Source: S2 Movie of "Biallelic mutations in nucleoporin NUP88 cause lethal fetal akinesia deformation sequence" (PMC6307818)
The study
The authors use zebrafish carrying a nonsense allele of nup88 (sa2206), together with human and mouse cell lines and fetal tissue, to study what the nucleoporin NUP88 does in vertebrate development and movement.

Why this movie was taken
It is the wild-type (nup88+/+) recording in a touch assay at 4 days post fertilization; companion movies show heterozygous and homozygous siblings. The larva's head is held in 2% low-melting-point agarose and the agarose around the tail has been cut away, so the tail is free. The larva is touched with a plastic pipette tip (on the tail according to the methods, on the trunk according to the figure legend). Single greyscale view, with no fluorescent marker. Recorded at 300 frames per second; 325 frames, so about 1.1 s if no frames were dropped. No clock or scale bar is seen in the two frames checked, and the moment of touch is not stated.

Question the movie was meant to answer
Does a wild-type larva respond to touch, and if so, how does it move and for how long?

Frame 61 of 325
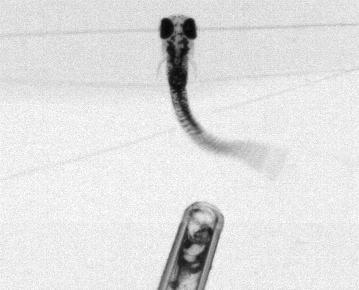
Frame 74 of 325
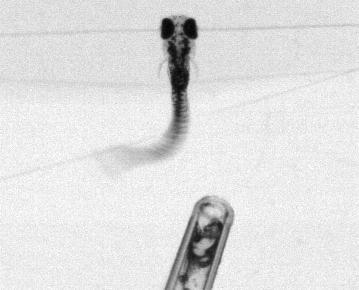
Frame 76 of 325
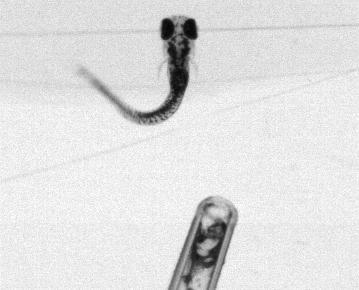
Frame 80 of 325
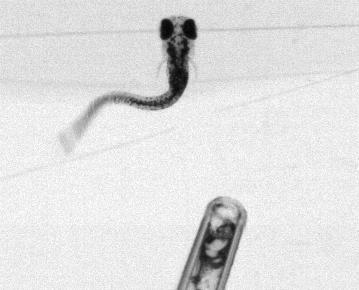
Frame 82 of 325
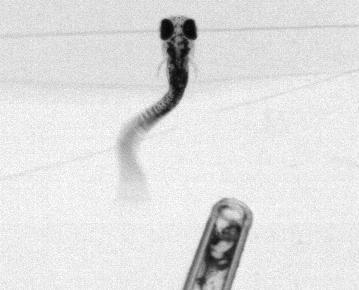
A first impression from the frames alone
Within about 60 ms of active onset, fast trunk-led beats give way to slow, tail-led strokes. Seen in frames: early bend peaks fall near frames 49, 53 and 56, so half-cycles are only about 10 to 13 ms and the front trunk leads each reversal. The next peaks fall near 66, 77, 88 and 102, so half-cycles are about 33 to 47 ms. Here the tail reverses first while the front trunk still holds the old bend (frames 80, 82, 93 and 96). Tempo, amplitude and bending order therefore change together within about one beat, which looks like a switch of program rather than a gradual drift. Established knowledge: restrained larvae can struggle with slow, large, tail-first bends. Inference: escape or swim circuits may hand over to a struggling circuit very quickly, perhaps because the held head makes swimming fail. The caution is that the frame 53 beat may have been cut short by the pipette, and mechanics of a held body can reorder bending without a change in motor order.

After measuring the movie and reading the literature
Touched, head-held fish switch from escaping to struggling
In all three head-held zebrafish larvae filmed (one each normal, carrier and mutant), a few fast beats that start near the head gave way, about 50 to 80 ms after movement began, to slow strokes that start at the tail; the likely reason, not tested here, is a change from escape to struggling.

What cannot be settled comes first. No nerve was recorded, no unheld larva was filmed, and there is one larva per genotype. Cause and neural mechanism are therefore untested.

What is seen is clear. A wild-type larva, head held in agarose, answers a tail touch with a few fast beats and then slow, large strokes led by the tail. I traced the midline and plotted curvature over time. In S2, half-cycles go from 7-15 ms to 36-59 ms. The direction of bending turns round as well. One bend, frames 59-69, arrives head-to-tail and is removed tail-to-head, about 73 ms after movement starts.

The same order change appears in 3 of 3 larvae. Wherever a value could be obtained, 9 of 9 early reversals were front-first and 14 of 14 later ones tail-first. The later set is firm: 13 of 14 survive every re-tracking. The early set is weaker: only 4 of 9 do, the leads are 1-3 frames, and all four early reversals of the heterozygote are poorly measured while its tail rests on the pipette. Its early tempo is also irregular.

In the mutant the pipette has moved away before the tail-first strokes, so contact at that moment is not needed in that one fish. A blur test finds the cut in S2 at frames 176-177 and four weaker suspect steps, two larvae in all. These could alter an interval by about a frame, but not the body shapes that show the order. The cut does make response duration from this file unsafe.

The best reading is that escape swimming gives way to struggling, a known larval behaviour with slow tail beat and strong whole-body bends. Passive mechanics is the main rival. A clamped-beam model can make an ordinary drive look tail-first; with an unchanged drive, though, slower beats should follow the drive more closely, and here the order flips the other way. That favours a change of drive without proving it. Nerve recordings at front and tail would decide.

The paper reports response rate and duration only; its superimposed frames carry no time order. The nearest paper I opened evokes escape and struggle with different stimuli and could not measure front-to-tail order in its recordings. The key 2008 paper was not available. What remains new is the timed switch within one response in three larvae: a new case of a known kind. Practical point: "escape duration" in this assay may include struggling.

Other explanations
1. Passive mechanics reorder an unchanged drive, 20%. For: a linear clamped-beam model gives tail-first curvature from simultaneous or weakly head-to-tail drive when drag or inertia is large, so the reader's own refutation test is partly met. Against: with a fixed drive, slower beats should follow the drive more closely, so lower frequency should move order toward that of the drive; the data go the other way. Stiffness and drag were not measured and the model is small-amplitude, so it does not decide.

2. Pipette contact sets the early beats or re-triggers the fish: shapes details, 10% as full cause. For: contact at S2 52-54 and S3 about 37-39, 47, 60-63. Against: in S4 the tip is away from the tail by frames 40-44 before the tail-first strokes; in S2 tail-first strokes continue long after the tip leaves view near frame 100. A neural after-effect of contact is not excluded.

3. Lost frames, under 5%: they could change an interval by a frame or so at S2 84, 110, 111 and S4 55, but order is visible in single-frame body shapes.

4. Tracking error, under 5% for late strokes, about 10% for the weak early ones. Early order is visible by eye in S2 51, 54 and S4 36.

5. nup88 effect: no sign of one, since 1 of 1 larva of each genotype switches; differences in degree cannot be tested.

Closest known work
Nearest opened: PMC6449084 (Pujala & Koyama 2019; passages). Same: larvae make fast forward escapes and slow backward struggles with strong whole-body bends, citing Liao & Fetcho 2008; it discusses how one may turn into the other (struggle to escape, by further recruitment). Different: the two were evoked by different stimuli, and single-site nerve recordings could not show front-to-tail order. Left as new: the within-response change from front-first to tail-first, timed in 3 larvae.

PMC5499942 (opened, passages): head-embedded, tail-free 4 dpf larvae; acoustic escape, fast then slow swimming; states single touch at rest gives escape, continuous stimulation struggling. No tail-first switch in passages read.
PMC6449028 (opened, passages): semi-restrained touch C-start; no match on struggling.
PMC6146226 (opened, passages): CoLo cells active in escape only, not swimming or struggling.
PMC5494356 (Xenopus): opened; returned passages did not describe the transition. PMC7618495: no match.
Not read: Liao & Fetcho 2008, not found in the open collection. That it shows tail-to-front struggling is from memory, and it may already show such transitions.

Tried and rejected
Greedy tracer failed on sharp bends; first beam tracer overran the tail tip and was shortened. Curvature beyond about 115 px not used. Re-tracking kept every sign but lost many early S3 values. Dropped-frame test found the known cut and four weaker suspects; my earlier judgement by eye from a check that none were suspect was too clean. Beam model does not exclude passive tail-first bending. Pipette as sole cause rejected on S4 only.

